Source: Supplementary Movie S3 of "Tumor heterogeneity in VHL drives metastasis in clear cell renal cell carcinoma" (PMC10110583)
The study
The authors delete the tumour suppressor gene VHL by CRISPR/Cas9 in renal cancer cell lines and test whether, and how, cells with and without VHL affect each other's behaviour, in culture and in tumours.

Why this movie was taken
It tests soluble factors without the two cell types sharing a well. Mouse RENCA (RC) cells with intact VHL (VHL-WT), labelled with mStrawberry (red), were grown to about 90% confluence and scratched with a pipette tip to leave a gap. Left panel (a): VHL-WT cells in fresh medium. Right panel (b): VHL-WT cells in conditioned medium (CM) from VHL-KO cells; no VHL-KO cells were added. White dotted lines lie along the gap edges; the paper does not define them. The greenish background in a is not explained. Methods for these assays: 10× objective, FITC and TRITC channels, an image every 15 min for 20 h. No clock or scale bar is visible in the frames supplied.

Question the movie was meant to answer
Does medium conditioned by VHL-KO cells affect the movement of VHL-WT cells at a scratch, and if so how?

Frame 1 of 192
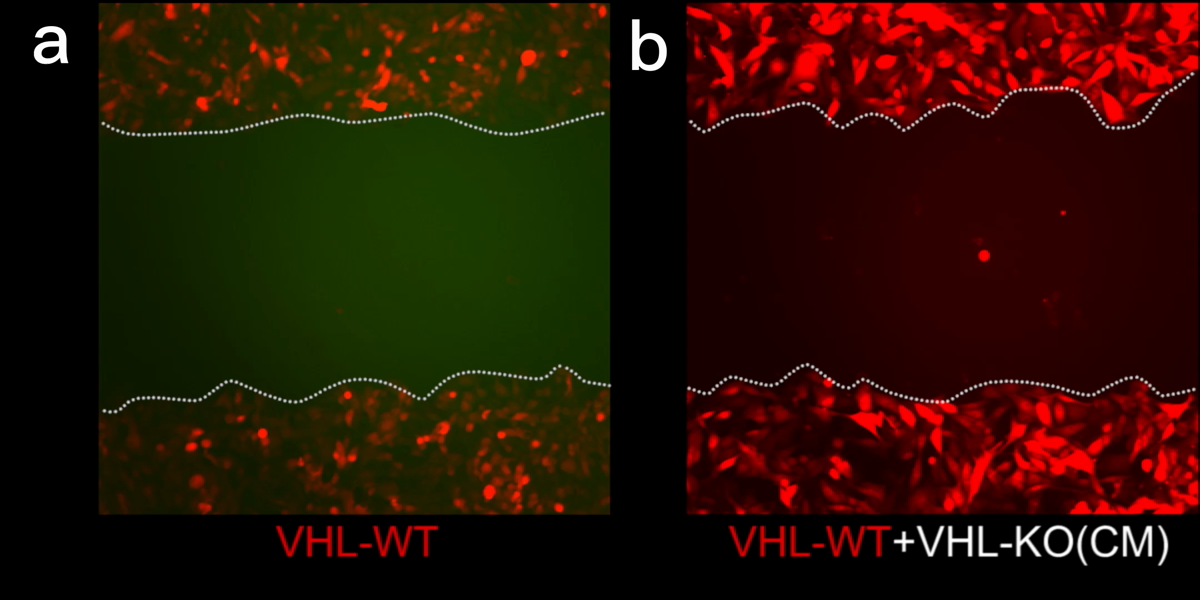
Two sheets of VHL-WT kidney carcinoma cells face a bare strip in each well, and the question is how their edge cells will cross it. In other scratched cultures, cells that lose neighbours on one side polarise toward the free space, push out actin-driven lamellipodia, grip the substrate through integrins and pull forward, with followers and cell division adding to closure. VHL normally marks hydroxylated HIF-α for destruction; without it, HIF accumulates and drives secretion of factors such as VEGF. The medium in b carries whatever VHL-KO cells released, but also their waste and depleted nutrients, so a difference from fresh medium would not by itself identify a secreted signal.

Neither population has yet invaded: the mStrawberry-labelled cells stop at the dotted margins, and the gaps are of similar width, giving a fair starting point. The gap in b holds a lone round body, probably a cell detached by the scratch. Cells in b are mostly spread, spindle-shaped or polygonal, whereas in a the brightest are small and rounded among many faint ones. Rounding could mean poor attachment or mitosis, but differing expression or exposure could hide dim, spread cells, so brightness cannot be read as a medium effect.

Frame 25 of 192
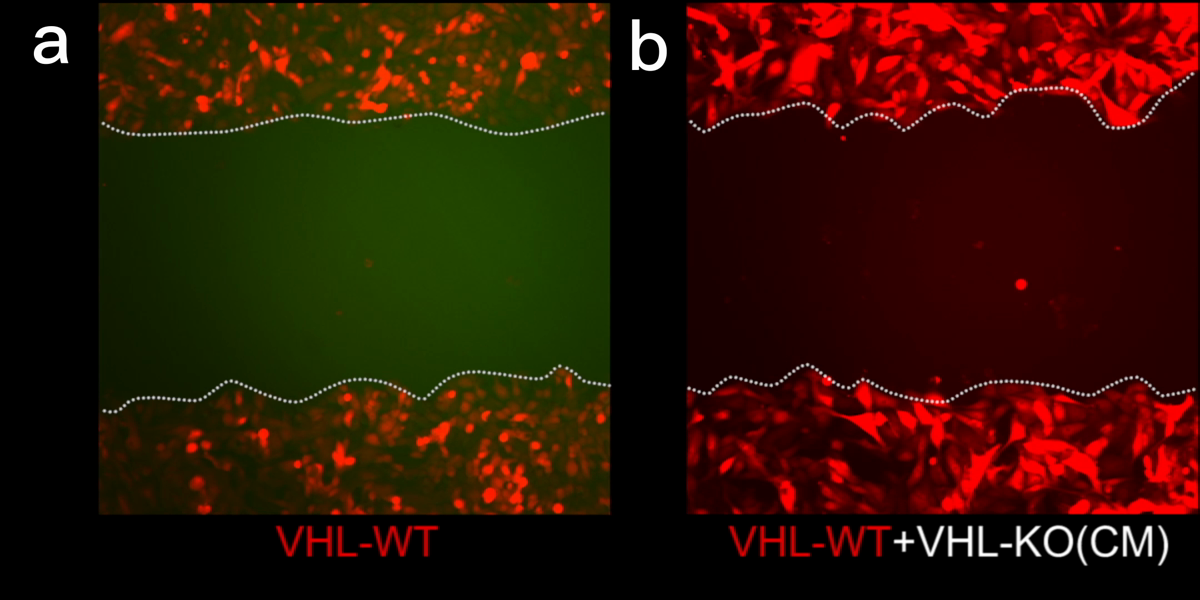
Neither sheet of VHL-WT cells has begun to close its gap as a whole, but in b single edge cells have started to spread. The movie holds 80 distinct images, so at 15 min each this is about 2.5 h. On the lower margin of b, one cell has moved onto the dotted line and bulges past it as a low dome. In other scratched epithelia, a lag of this kind is common while cells reorganise adhesions and cytoskeleton, then polarise and extend lamellipodia.

On the upper margin of b, the wedge-shaped cell at the tip of one lobe broadens, and neighbours lengthen along the adjacent recess, with a first thin rim showing past the line there. In a, the bright edge cells stay at the margin, though many cells are faint and thin spreading could be missed. One early protruding cell cannot show an effect of the medium.

The round body in b stays round; it is carried about three of its own diameters, mostly within an hour, then barely moves. This supports a loosely attached cell displaced by fluid, not a migrating one, so it should not count as invasion.

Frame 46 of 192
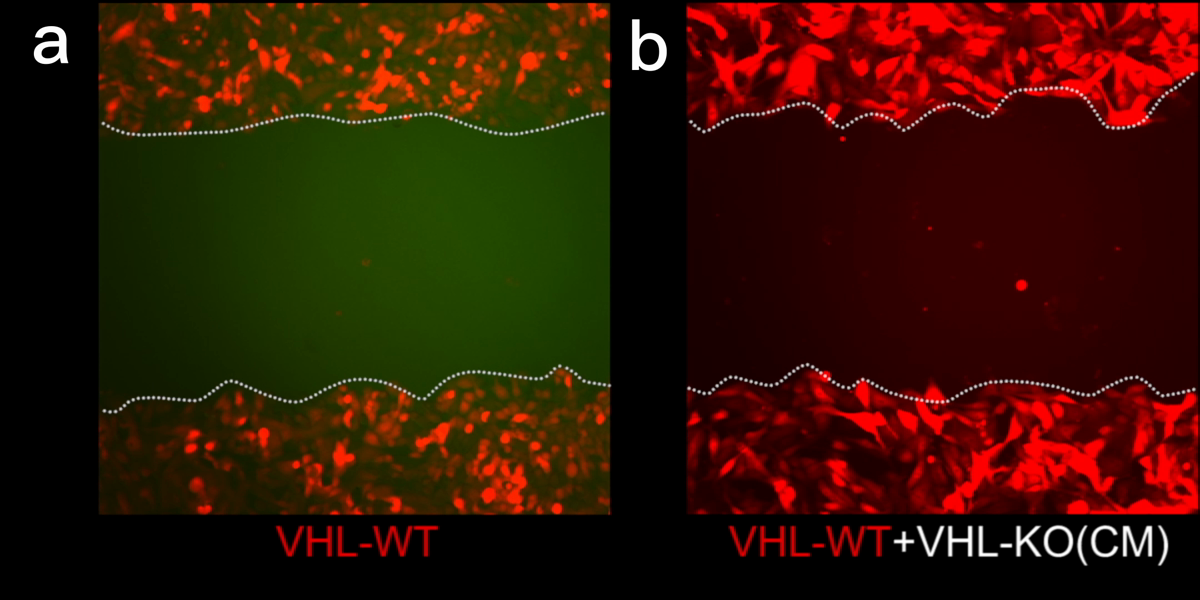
VHL-WT cells in b are now reaching into the bare strip at several places, though neither sheet is advancing together. On the lower margin, the cell that was a low dome has grown into a peak pointing into the gap, while the line has stayed fixed. That is probably actin-driven protrusion gripping new substrate, with the cell body still anchored among its neighbours. A small body just ahead of it fades as the peak rises; it may have been covered, taken up or washed away.

On the upper margin, the former wedge-shaped cell flattens along its lobe and sends a short process sideways past the line. In the recess beside it, stretched cells now form a narrow band beyond the line. So two neighbouring parts of this margin are spreading, one by a single process and one by cells lying along the edge.

In a, the bright edge cells hold, apart from slight bulges at the upper margin. Thin, faint protrusions would be harder to see there, so a difference between media cannot yet be judged. The round body in b stays put and round, so it has not spread on the substrate.

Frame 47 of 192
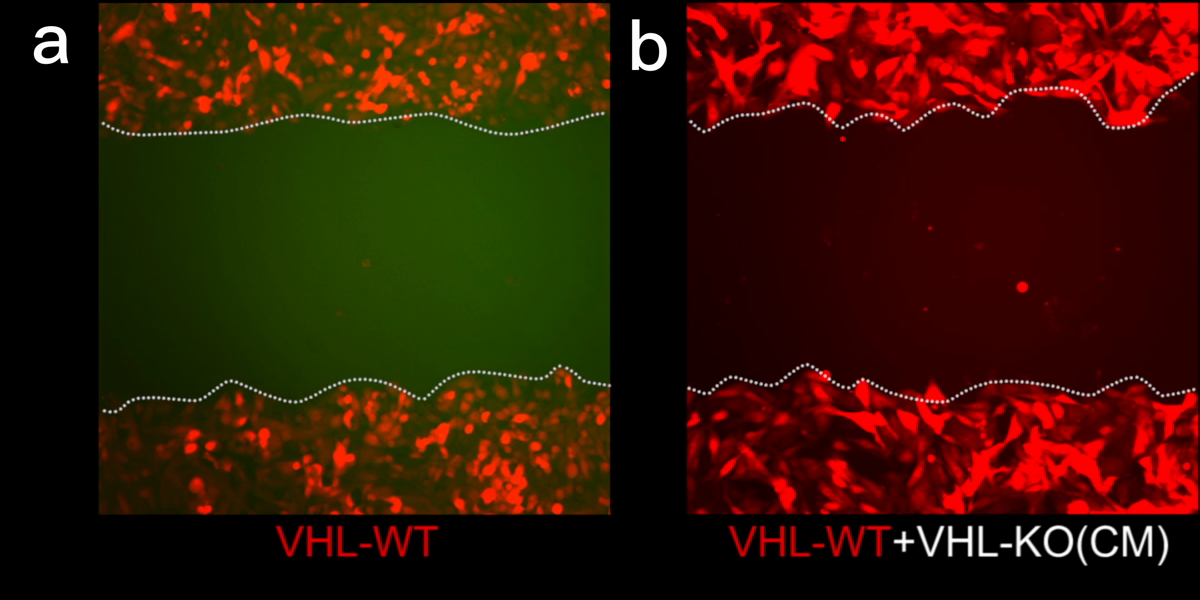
Neither sheet of VHL-WT cells advances visibly over this single step. It joins two successive images, so it represents about 15 min, still short compared with the hours crawling tumour cells usually need to move a body length, as adhesions assemble, bear load and release at the rear.

The cell reaching out from the lower margin of b keeps its peak beyond the dotted line, the sideways process on the upper lobe stays out, and the cells in the recess keep their shapes and contacts. None of these protrusions has collapsed, which fits extensions held by adhesions to the substrate, though one step cannot prove that they are anchored.

Both wells, including their empty gaps, brighten together by several percent, so this jump comes from imaging and not from a burst of mStrawberry production. The round body in b stays round and shifts only slightly, still consistent with drift. The edges in a also hold, so no difference between the media can be read here.

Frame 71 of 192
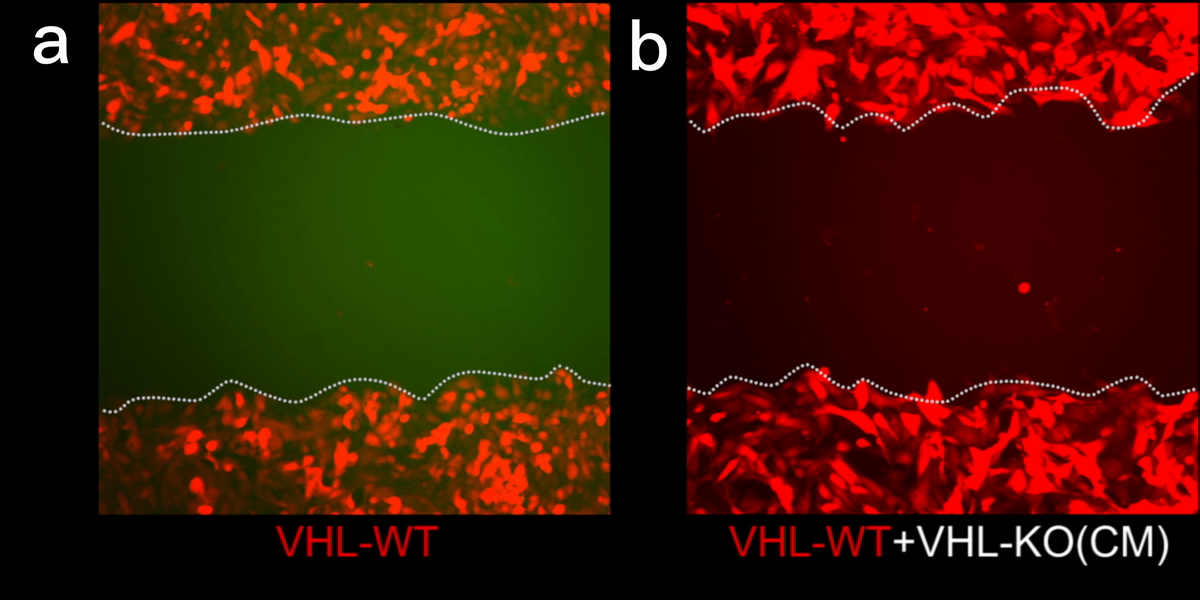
VHL-WT cells in b are filling the recess of the upper margin, the first advance there shared by several neighbours, by about 7 h. Stretched cells lie across it as a thin band roughly two thirds of a rounded cell's diameter deep, with one pointed process leading and a smooth arched edge beside it. The arch suggests tension along the edge, with the point probably a crawling protrusion; neither actin nor myosin is labelled. On the next lobe, the former wedge-shaped cell keeps its process sideways past the line and lengthens it slightly.

The peaked cell on the lower margin keeps its foothold over roughly 2.5 h, leaning and narrowing but barely gaining ground. Such persistence supports adhesion to the substrate, while its body probably remains held by neighbours or lacks enough traction to leave. A second, slender process begins to cross elsewhere on that margin.

Behind the lower peak, cell material breaks into a string of small bodies and then looks more clumped. This could be blebbing or death of one cell, or retraction of thin processes; without a death marker, it cannot be attributed to the medium.

In a, the edges move little. Both gaps remain wide, but local spreading is now easier to see in conditioned medium.

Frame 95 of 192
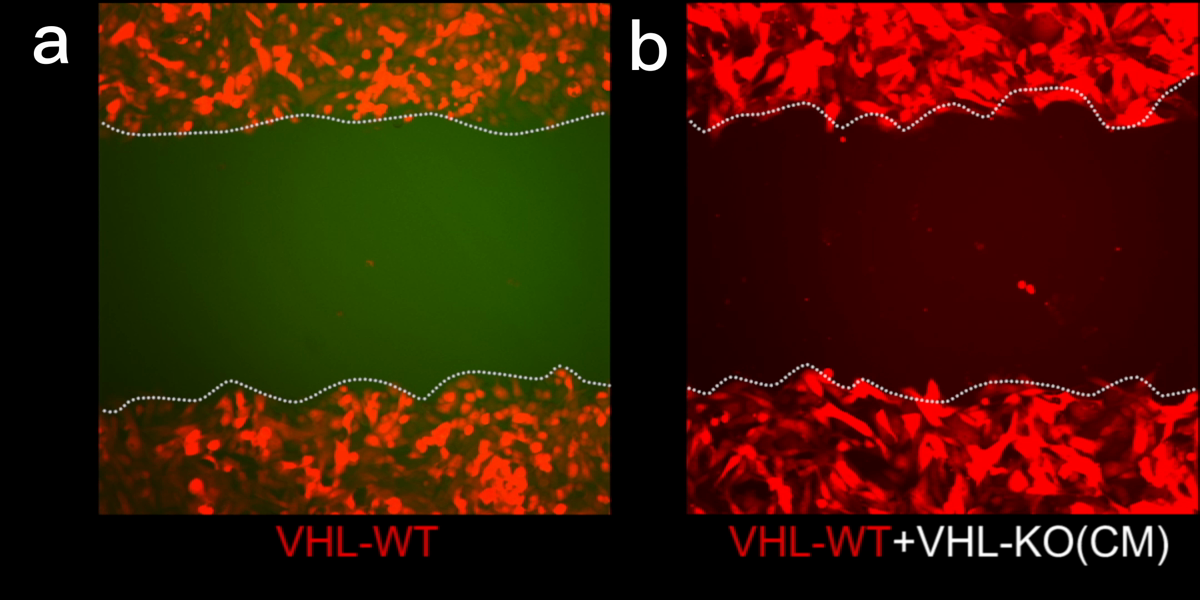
The lone cell in b's gap has probably divided, so it adds a cell there without any cell having migrated in. It stays round for most of this interval, turns oval, then resolves within about 45 min into two touching bodies of similar size, each smaller than the parent. This fits anaphase elongation followed by cytokinesis; fragmentation, or a doublet turning into view, remains possible without a chromosome marker. Its long round phase probably reflects failure to spread, since mitosis usually lasts about an hour, although a delayed mitosis could also explain it. Deep in b's lower sheet, another rounded cell becomes two small, equal bodies that move apart and then become less distinct, again more like division than fragmentation.

By about 10 h, cells in b's upper recess have pushed further past the line, to about one rounded cell's diameter on average, behind a smooth arched front. The lobe beside it extends its sideways process by a similar amount. The lower peak gains little, while the slender process on that margin becomes distinct.

In a, a dim cell at one end of the lower margin is putting out faint, thin processes, so probing is not confined to conditioned medium. One division says nothing about the medium.

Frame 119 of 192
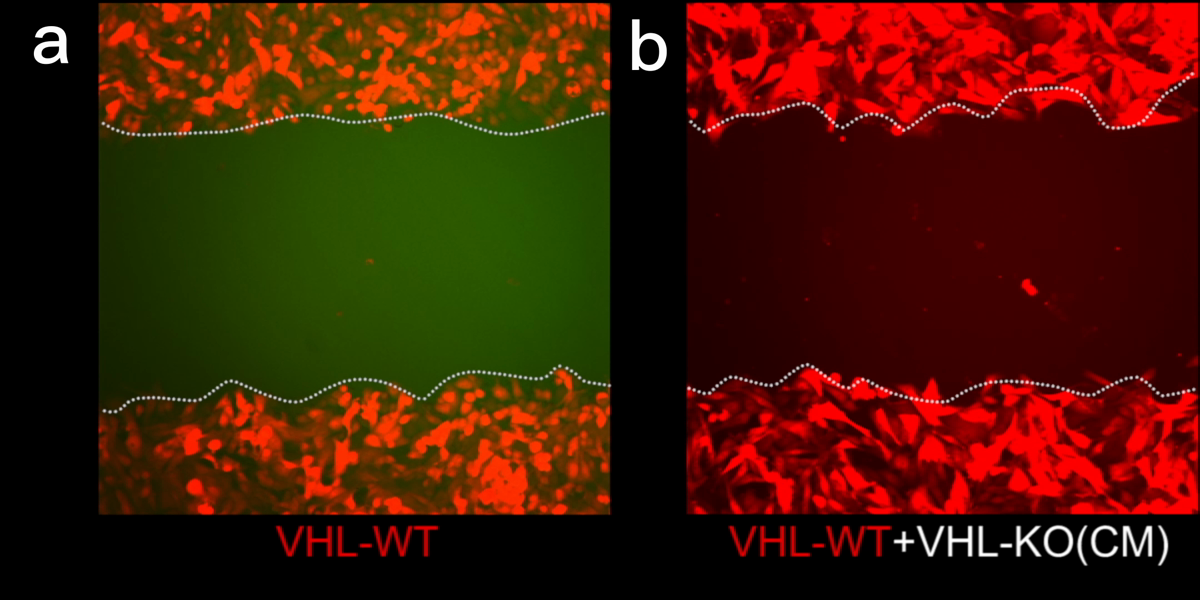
VHL-WT cells in b continue a slow advance along the upper margin by about 12 h, most clearly in the recess, where they now lie about 6% of the gap's width past the dotted line on average. A cell on the adjoining lobe has lengthened its sideways process into a tapered arm, more than two rounded-cell diameters longer than at 5 h. Edge cells on two other lobes bulge slightly past the line, probably by local actin-driven spreading. On the lower margin the peak holds without gaining ground, and further along a fan-shaped cell front appears at the limit of the field, ahead of the margin; its cell body lies out of view.

Just behind the lower margin, a spindle-shaped cell broadens at one end and thins into a tail, a front–rear polarity typical of crawling cells, though it travels little. The presumed daughters in the gap stay touching, pivot and enlarge. Lasting about 2.5 h without breaking up, they look less like a dying cell, while their failure to spread supports poor attachment.

In a, the dim cell on the lower margin now has two distinct thin processes in the gap, a fainter one extends from the upper margin, and a small rounded cell bulges past it. Individual probing therefore occurs in fresh medium too, but the front as a whole stays put.

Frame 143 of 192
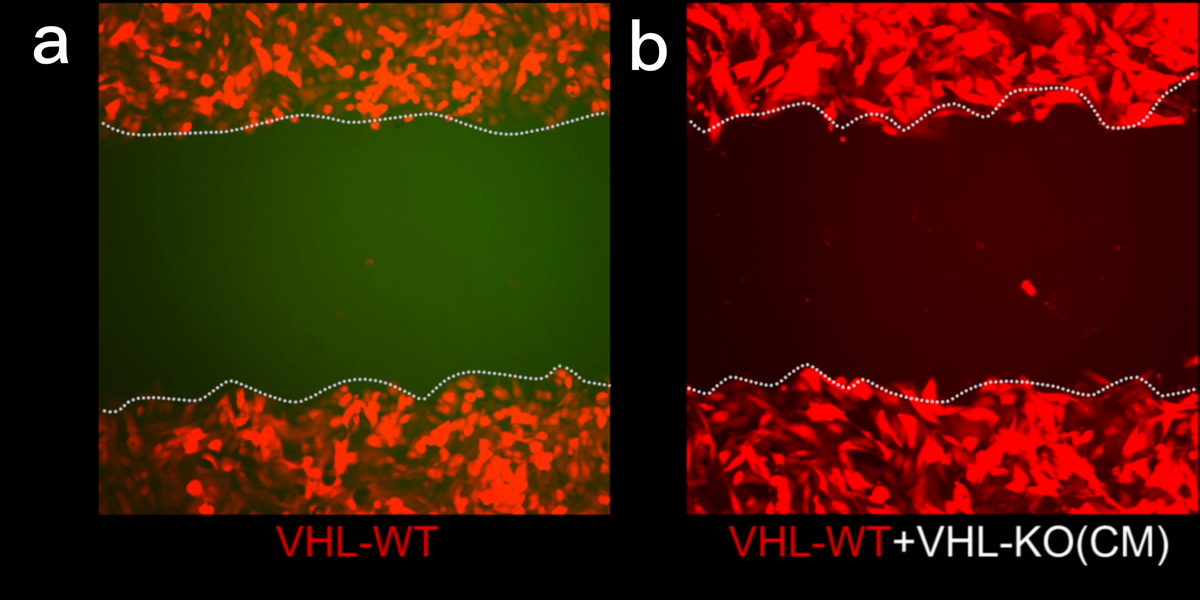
VHL-WT cells in b keep moving past the upper margin by about 15 h, still locally. Those in the recess reach about 8% of the gap's width beyond the dotted line, and the arm from the next lobe lengthens further along the edge. On another upper lobe, faint material spreads past the line, consistent with a thin lamella or a dim cell. On the lower margin, the slender process seen earlier persists without much gain, and a new thin one appears late beside it. The older lower peak also holds its foothold but gains little, so adhesion alone is not producing sustained crawling. The cell front at the limit of the field enlarges.

Deeper in the lower sheet, two cells round up midway through the interval. One stays compact, while the other becomes irregular by its end. This could be mitotic rounding followed by division or respreading, but no clear pair of daughters is visible, and rounding from detachment or death remains possible.

The presumed daughters in the gap stay paired and unspread. In a, the dim thin processes from both margins persist, and a rounded bulge on the upper margin withdraws and then comes out again. Fresh medium thus permits probing as well; what differs here is that b also gains ground over a stretch of its edge.

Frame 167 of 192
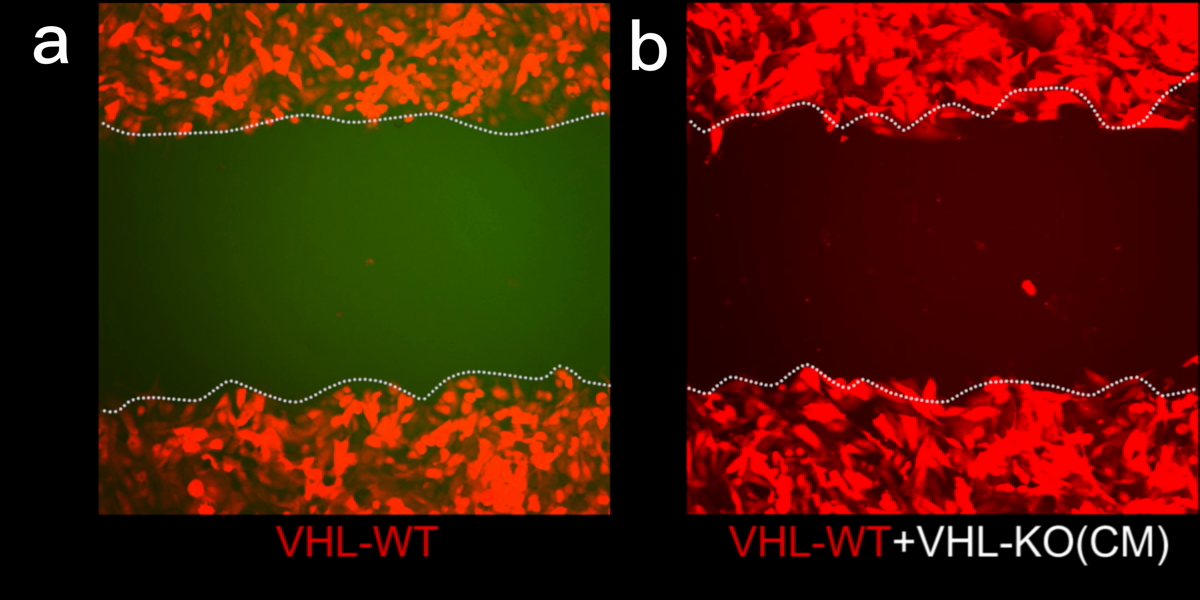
A VHL-WT cell at one end of b's upper margin pushes a tapered process into the bare strip, roughly doubling its reach over about 2.5 h to about 8% of the gap's width. It was already a short, bright stub past the line and lengthens in steps, with small bodies around its tip, probably by actin-driven extension secured by new adhesions. Along the same margin, the dim material noted earlier spreads further, now looking more like a broad, thin lamella. In the recess, cells broaden and gain only slightly, and the long arm on the next lobe holds its length. The lower protrusions only hold their footholds. The upper edge thus advances by a mixture of single processes and a locally shared front.

Deeper in b's lower sheet, small round bodies cluster late in the interval, consistent with blebbing or cell fragmentation; cause and link to the medium are unknown. The presumed daughters in the gap remain together and unspread.

In a, the rounded bulge on the upper margin repeatedly reaches out and draws back, as in blebbing or failed spreading, while the dim slender processes on both margins persist. Local advance is clearly greater in b, although both gaps stay wide.

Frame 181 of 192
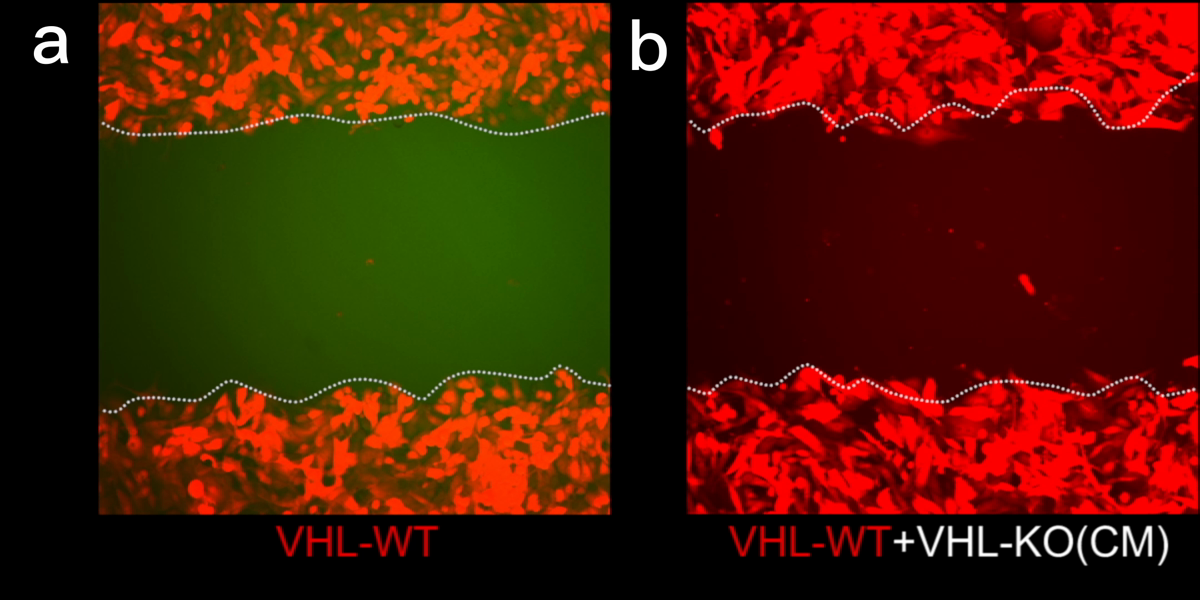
The VHL-WT cell with the tapered process at the end of b's upper margin is losing ground, so that advance was reversible. Between two successive images, about 15 min apart, the process shortens by roughly a quarter and broadens into a compact stub, then stays so, still beyond the dotted line. Probably its front adhesions failed and actomyosin contraction pulled the tip back; partial rounding before division or detachment is also possible. The rest of that margin does not retreat: cells in the recess, the long arm and the thin lamella keep their ground.

On b's lower margin, a cell beside the old peak thickens across the line, and the slender process further along holds. Deeper in, the cluster of small round bodies is quickly lost, so I no longer have good evidence there for progressive cell fragmentation.

The presumed daughters in the gap form a body about 40% longer than before, which could mean early spreading or simply reorientation. In a, the cell on the upper margin that bulged earlier now sends out an irregular process, and the dim slender processes persist. By about 19 h both gaps remain wide; b has gained a shallow strip along its upper edge, without sustained migration across.

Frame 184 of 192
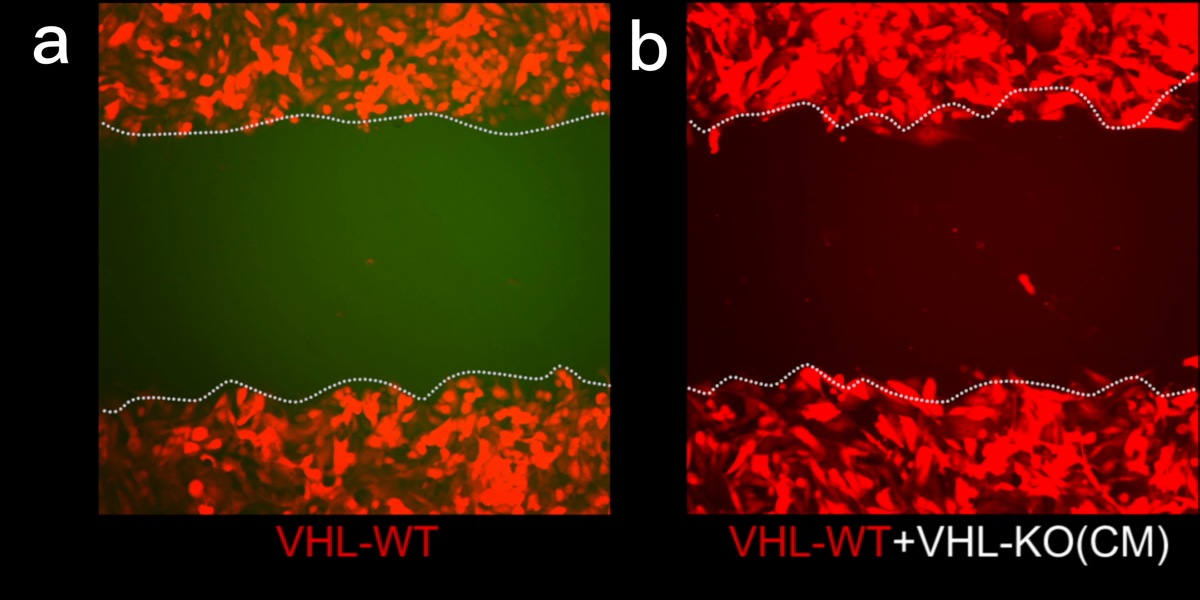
The VHL-WT cell at the end of b's upper margin has changed shape again, becoming narrower and about a quarter longer, with its tip further from the sheet. Only one new image separates these frames, so this took about 15 min and its course within that time is unseen. Renewed actin assembly and fresh contacts with the substrate could drive it, while the rear stays with its neighbours; earlier retraction may then have been one phase of a protrusion–retraction cycle. Rounding before division or detachment now looks less likely, although the cell could also be pivoting or stretching passively.

Both wells dim together at this step, in the empty gaps as well as in the sheets, so the sudden loss of mStrawberry signal comes from imaging and does not report cell death or loss of cells.

Elsewhere, b's lower protrusions and the cells in the upper recess hold their footholds, and the presumed daughters stay elongated without travelling, so early spreading is still unproven. The edges in a do not advance. One cell probing again is not sustained migration, and conditioned medium has produced local spreading but not gap closure.

